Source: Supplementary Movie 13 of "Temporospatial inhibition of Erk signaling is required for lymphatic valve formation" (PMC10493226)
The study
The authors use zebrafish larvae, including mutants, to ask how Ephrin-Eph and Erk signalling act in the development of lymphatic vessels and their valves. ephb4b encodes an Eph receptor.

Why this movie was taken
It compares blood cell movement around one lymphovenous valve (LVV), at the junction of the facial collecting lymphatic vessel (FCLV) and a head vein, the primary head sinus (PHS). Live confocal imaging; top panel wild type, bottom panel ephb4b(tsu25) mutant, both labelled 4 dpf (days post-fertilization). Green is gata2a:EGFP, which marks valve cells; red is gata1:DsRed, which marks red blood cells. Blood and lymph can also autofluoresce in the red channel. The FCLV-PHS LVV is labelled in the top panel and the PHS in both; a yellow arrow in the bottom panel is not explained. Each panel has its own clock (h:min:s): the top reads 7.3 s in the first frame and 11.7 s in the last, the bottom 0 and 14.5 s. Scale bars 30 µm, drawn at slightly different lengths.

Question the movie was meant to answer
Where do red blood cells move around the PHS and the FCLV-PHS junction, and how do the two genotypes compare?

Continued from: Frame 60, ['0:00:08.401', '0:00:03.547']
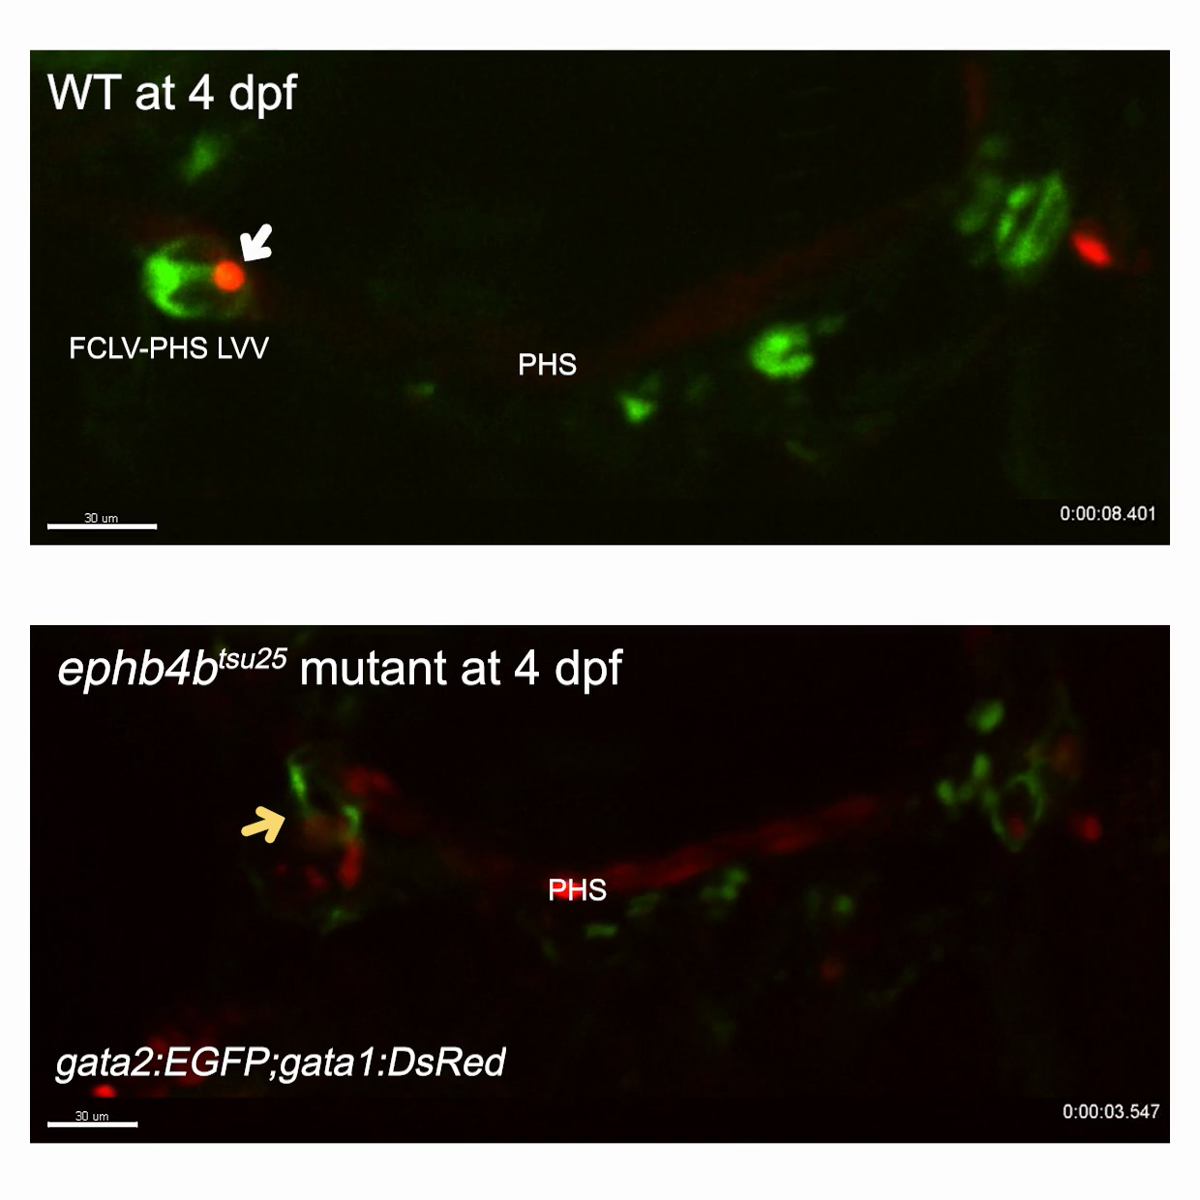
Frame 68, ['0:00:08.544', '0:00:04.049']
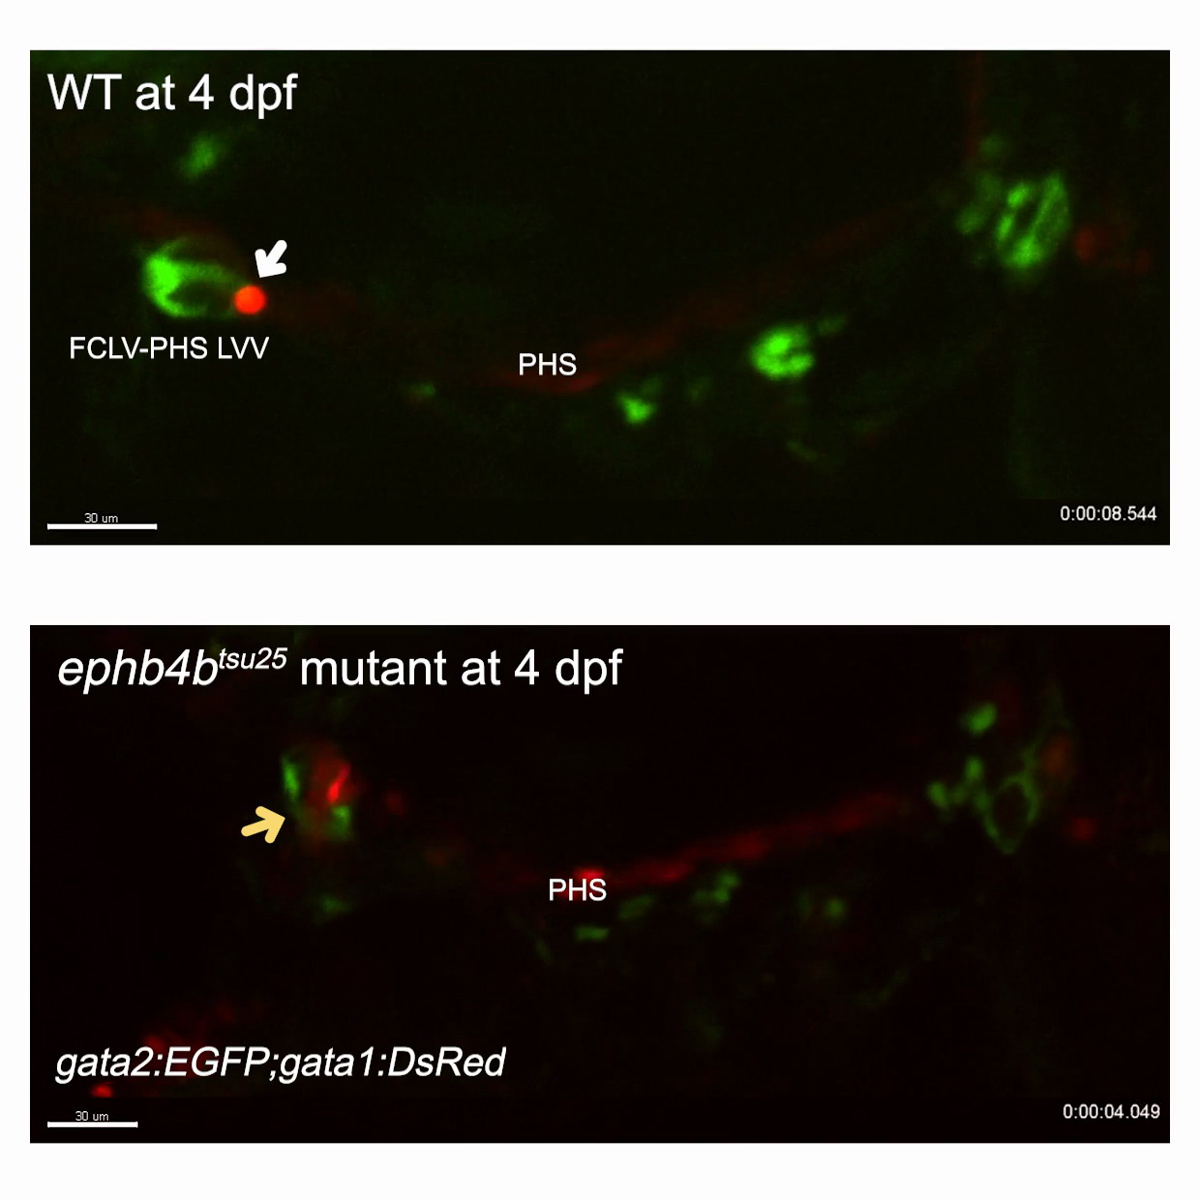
In the ephb4b mutant, blood flow comes in pulses, and the red cells behind the valve shift with them. A bright cell in the PHS nearly stalls from about 3.62 to 3.83 s, probably between heartbeats, while red cells hold their place in the pocket beyond the valve. By 3.98 s the PHS file stretches into fast streaks, and at 4.05 s the pocket is almost empty while an elongated red cell and weaker DsRed fill the hollow between the EGFP strips. This repeats the switch near 3.15 s, as expected if cells slosh across slack leaflets. However, EGFP cells elsewhere along the PHS now shift about 3 µm with the strips, weakening my argument against tissue or focus movement. I still cannot follow a cell through the gap.

In wild type, the arrowed cell moves about 9 µm in 0.14 s, out of the cup's mouth and toward the PHS. It never filled the hollow, so "travelling past" a competent valve again fits best.

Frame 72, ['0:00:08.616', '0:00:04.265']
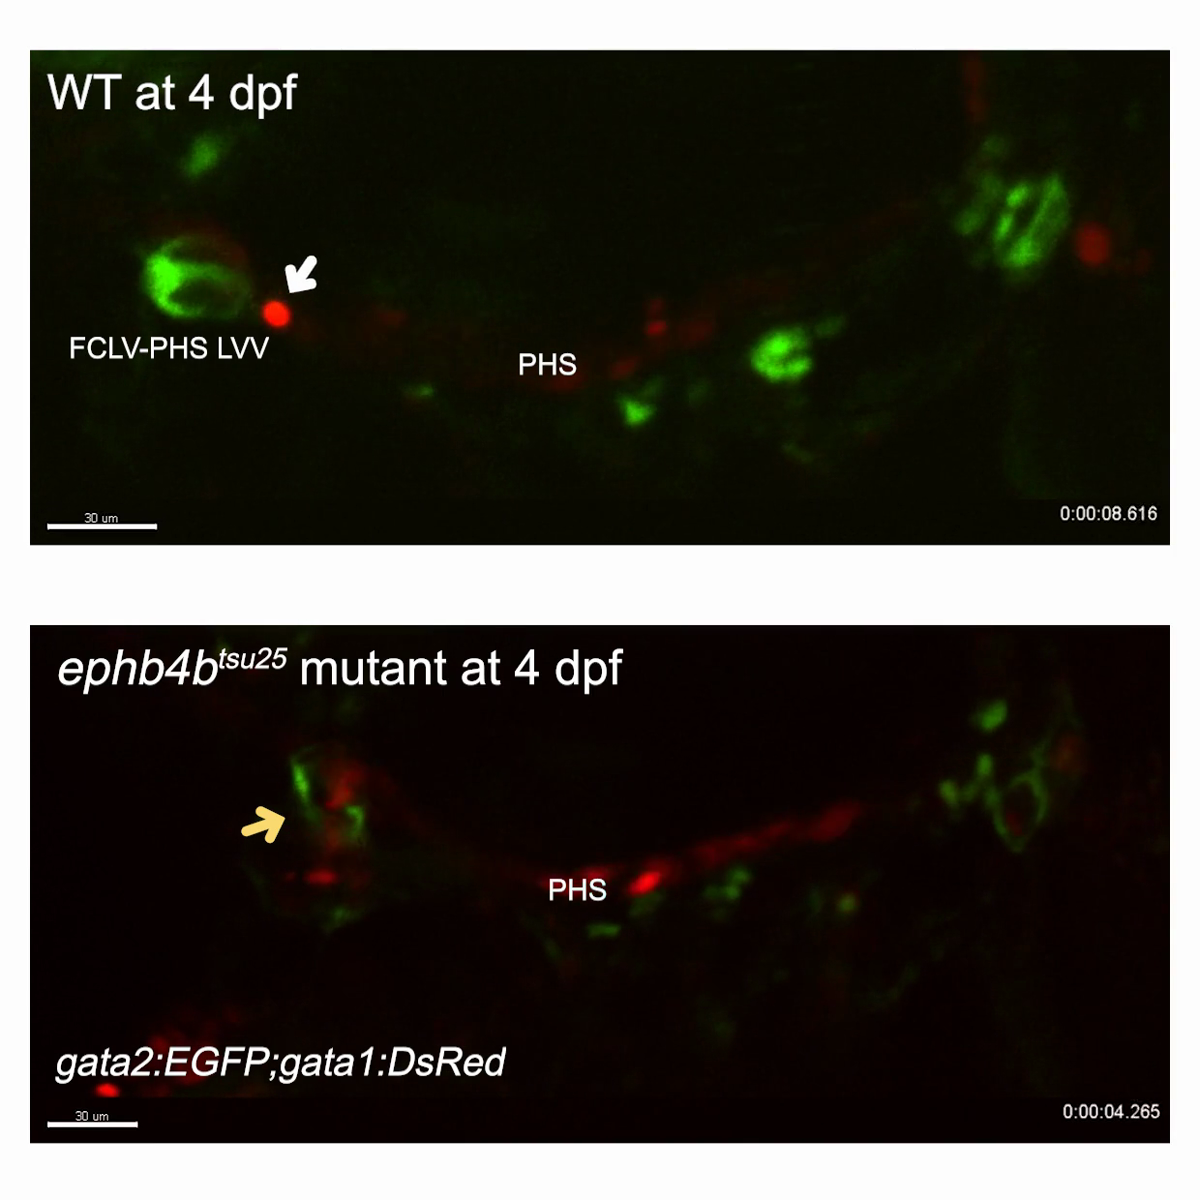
In the ephb4b mutant, red cells return to the pocket beyond the valve within about 0.07 s of leaving it. DsRed is back there by 4.12 s, passing through the gap between the EGFP strips, and distinct cells remain at 4.27 s while others still fill the hollow. The pocket thus empties for one time point and refills, as it did at 3.19 and 3.33 s, but too irregularly to follow each heartbeat. Valve strips and EGFP cells along the PHS all shift back together by 3-4 µm, and the pocket's faint outline sharpens as the cells reappear, so tissue carrying the pocket through focus explains much of the apparent emptying. It does not explain all: the elongated cell beside the strip is gone and a different one lies deeper in the pocket, so cells moved during the jolt. Red cells on both sides of the strips still fit a leaky valve, but I cannot follow one through.

In wild type, the arrowed cell moves another 8 µm or so in 0.07 s and clears the cup's rim, entering the PHS, while the hollow stays free of distinct red cells. The PHS stream breaks into separate cells, probably because flow slows.

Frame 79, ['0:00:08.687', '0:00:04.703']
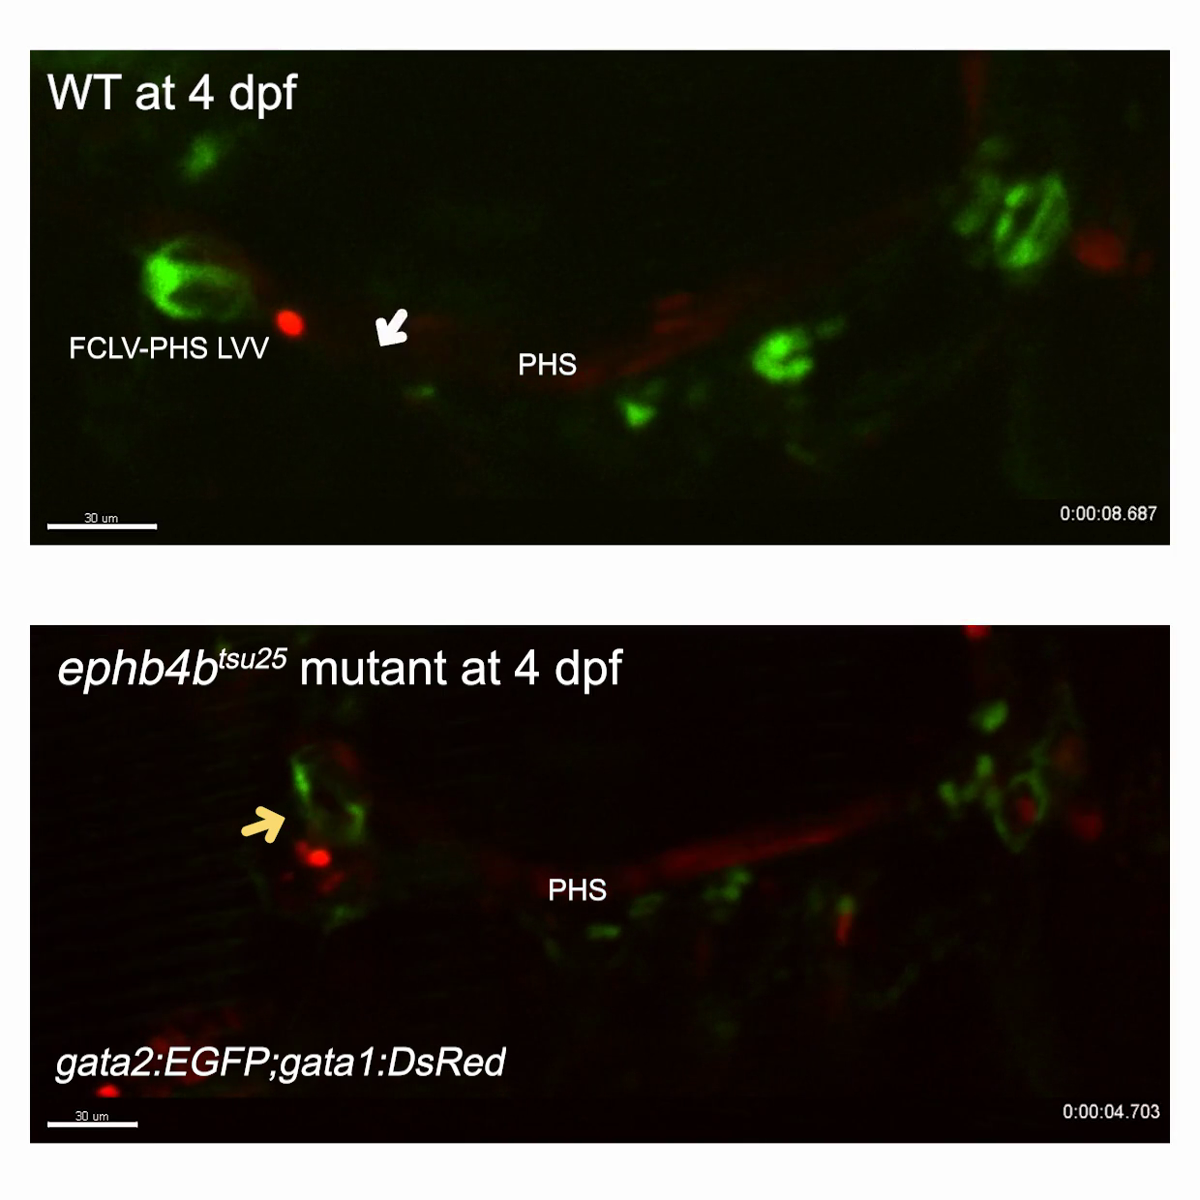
In the ephb4b mutant, this interval gives the clearest evidence yet of a red cell passing through the valve from the venous side. At 4.34 s a bright DsRed cell lies in the gap between the two EGFP strips with others lined up behind it in the hollow. At 4.41 s the signal stretches through the gap, and at 4.48 s a compact bright cell sits just past it, at the mouth of the pocket, about 6 µm beyond its position at 4.34 s. It is still there at 4.70 s while the hollow between the strips darkens. It is probably one cell squeezing through and rounding up. The strips and the EGFP cells elsewhere move by less than about 1.5 µm this time, so tissue passing through focus is a weaker explanation, though identity across each 0.07 s step is inferred. The PHS file smears into a fast stream by 4.56 s, yet the pocket keeps its cells, so fast venous flow alone does not empty it.

In wild type, the arrowed cell advances only about 4-5 µm down the PHS while blood farther along streaks past. It has left the valve, whose hollow stays free of distinct red cells.

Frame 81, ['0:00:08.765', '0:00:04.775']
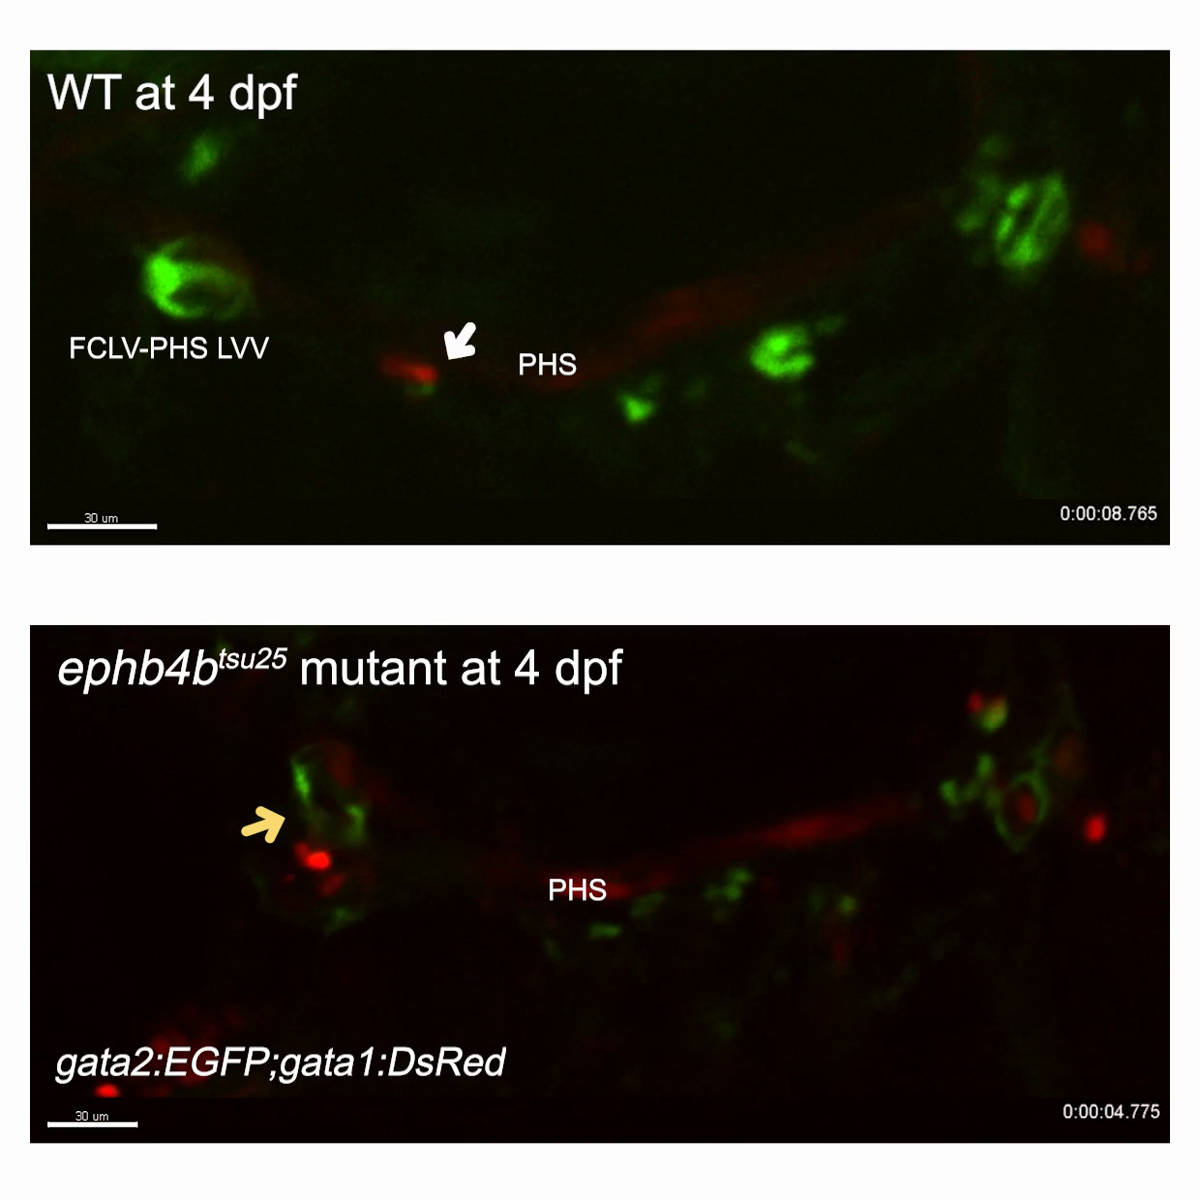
In wild type, the arrowed red cell is swept away from the valve into the main PHS current, completing its passage past the junction. It covers about 35 µm in 0.08 s, after advancing only 4-5 µm in the previous step, and its DsRed signal is drawn out along the vein, as expected for a fast cell smeared during scanning. This surge is probably the next heartbeat. The valve cup keeps its shape and its hollow stays free of distinct red cells, so a competent valve remains the best reading.

In the ephb4b mutant, the red cells in the pocket beyond the valve hardly move over 0.07 s, while blood in the PHS still streaks. The pocket is therefore largely shielded from the venous current, as expected for cells stranded in a lymphatic, though a slow side vessel could look similar. Faint DsRed spreads a little at the venous side of the EGFP strips, but no further cell visibly crosses the gap.

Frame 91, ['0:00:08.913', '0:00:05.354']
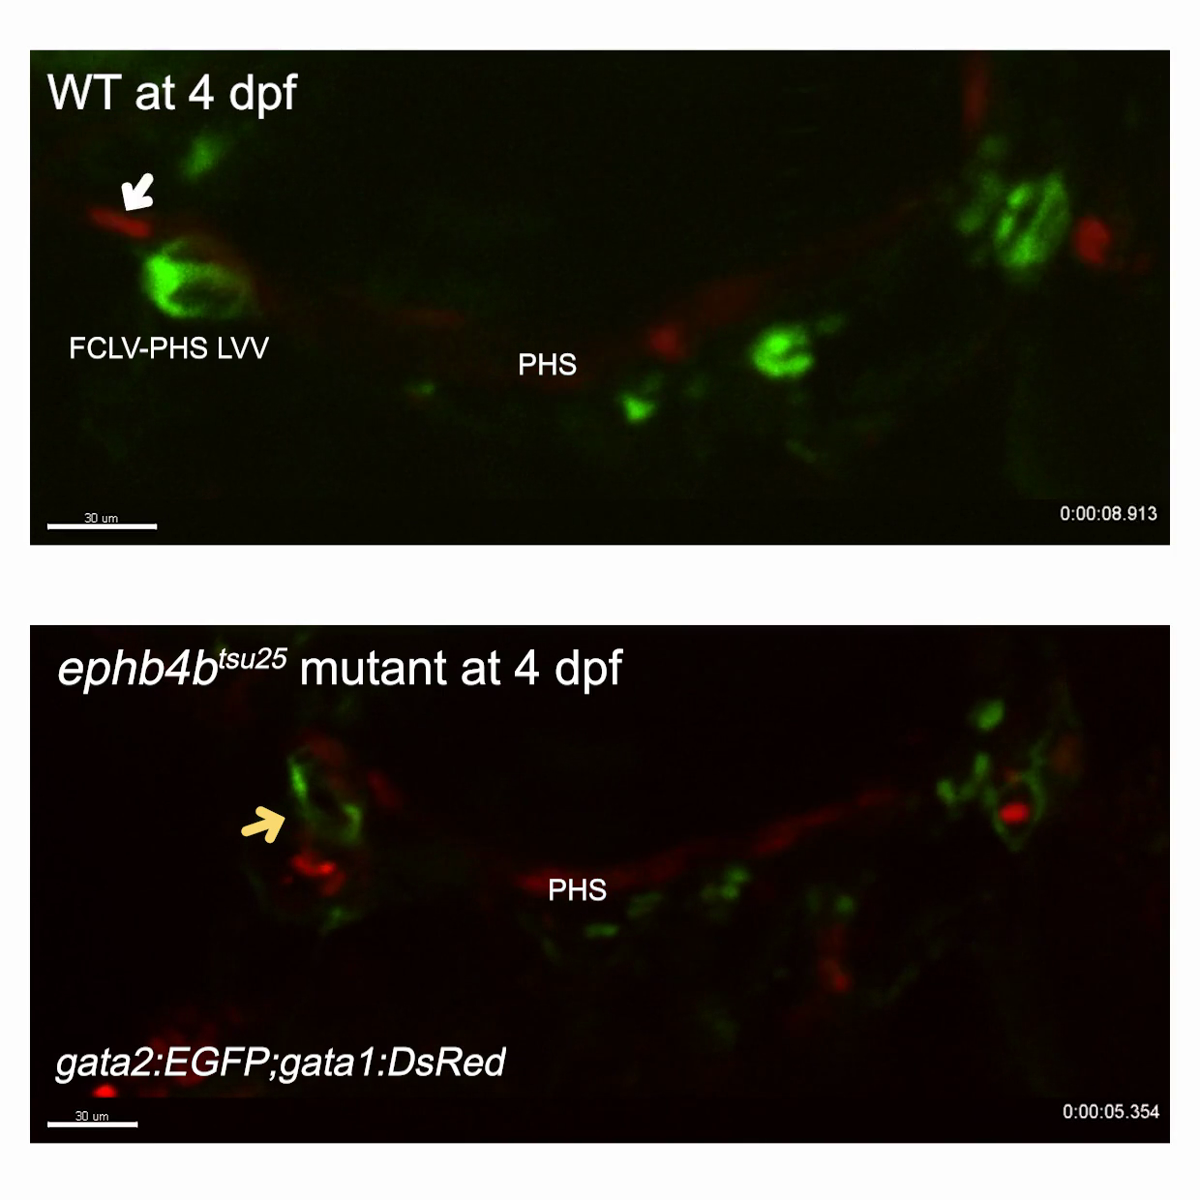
In the ephb4b mutant, more red cells probably enter the pocket beyond the valve in one brief event and then stay. At 4.92 s a bright DsRed cell sits in the gap between the EGFP strips, with a column of red cells behind it in the hollow, while the pocket looks depleted. By 5.00 s the gap is clear and the pocket holds about twice as much DsRed as before the event, as if the cell in the gap had joined those already there. They shift a little but remain until 5.35 s. The far EGFP ring hardly moves during the switch, while the pocket's outline jerks about 2 µm toward the valve, so this is a local movement and not whole-field drift. Similar switches came at 3.19, 3.33 and 4.05 s, with no fixed interval, so the heartbeat alone does not set them. Between events the pocket looks shielded, but not permanently.

In wild type, the tracked red cell probably continues down the PHS at about 35 µm per 0.07 s. The arrow then switches to a second, elongated cell arriving along the cup's outer rim, while the hollow stays free of distinct red cells.

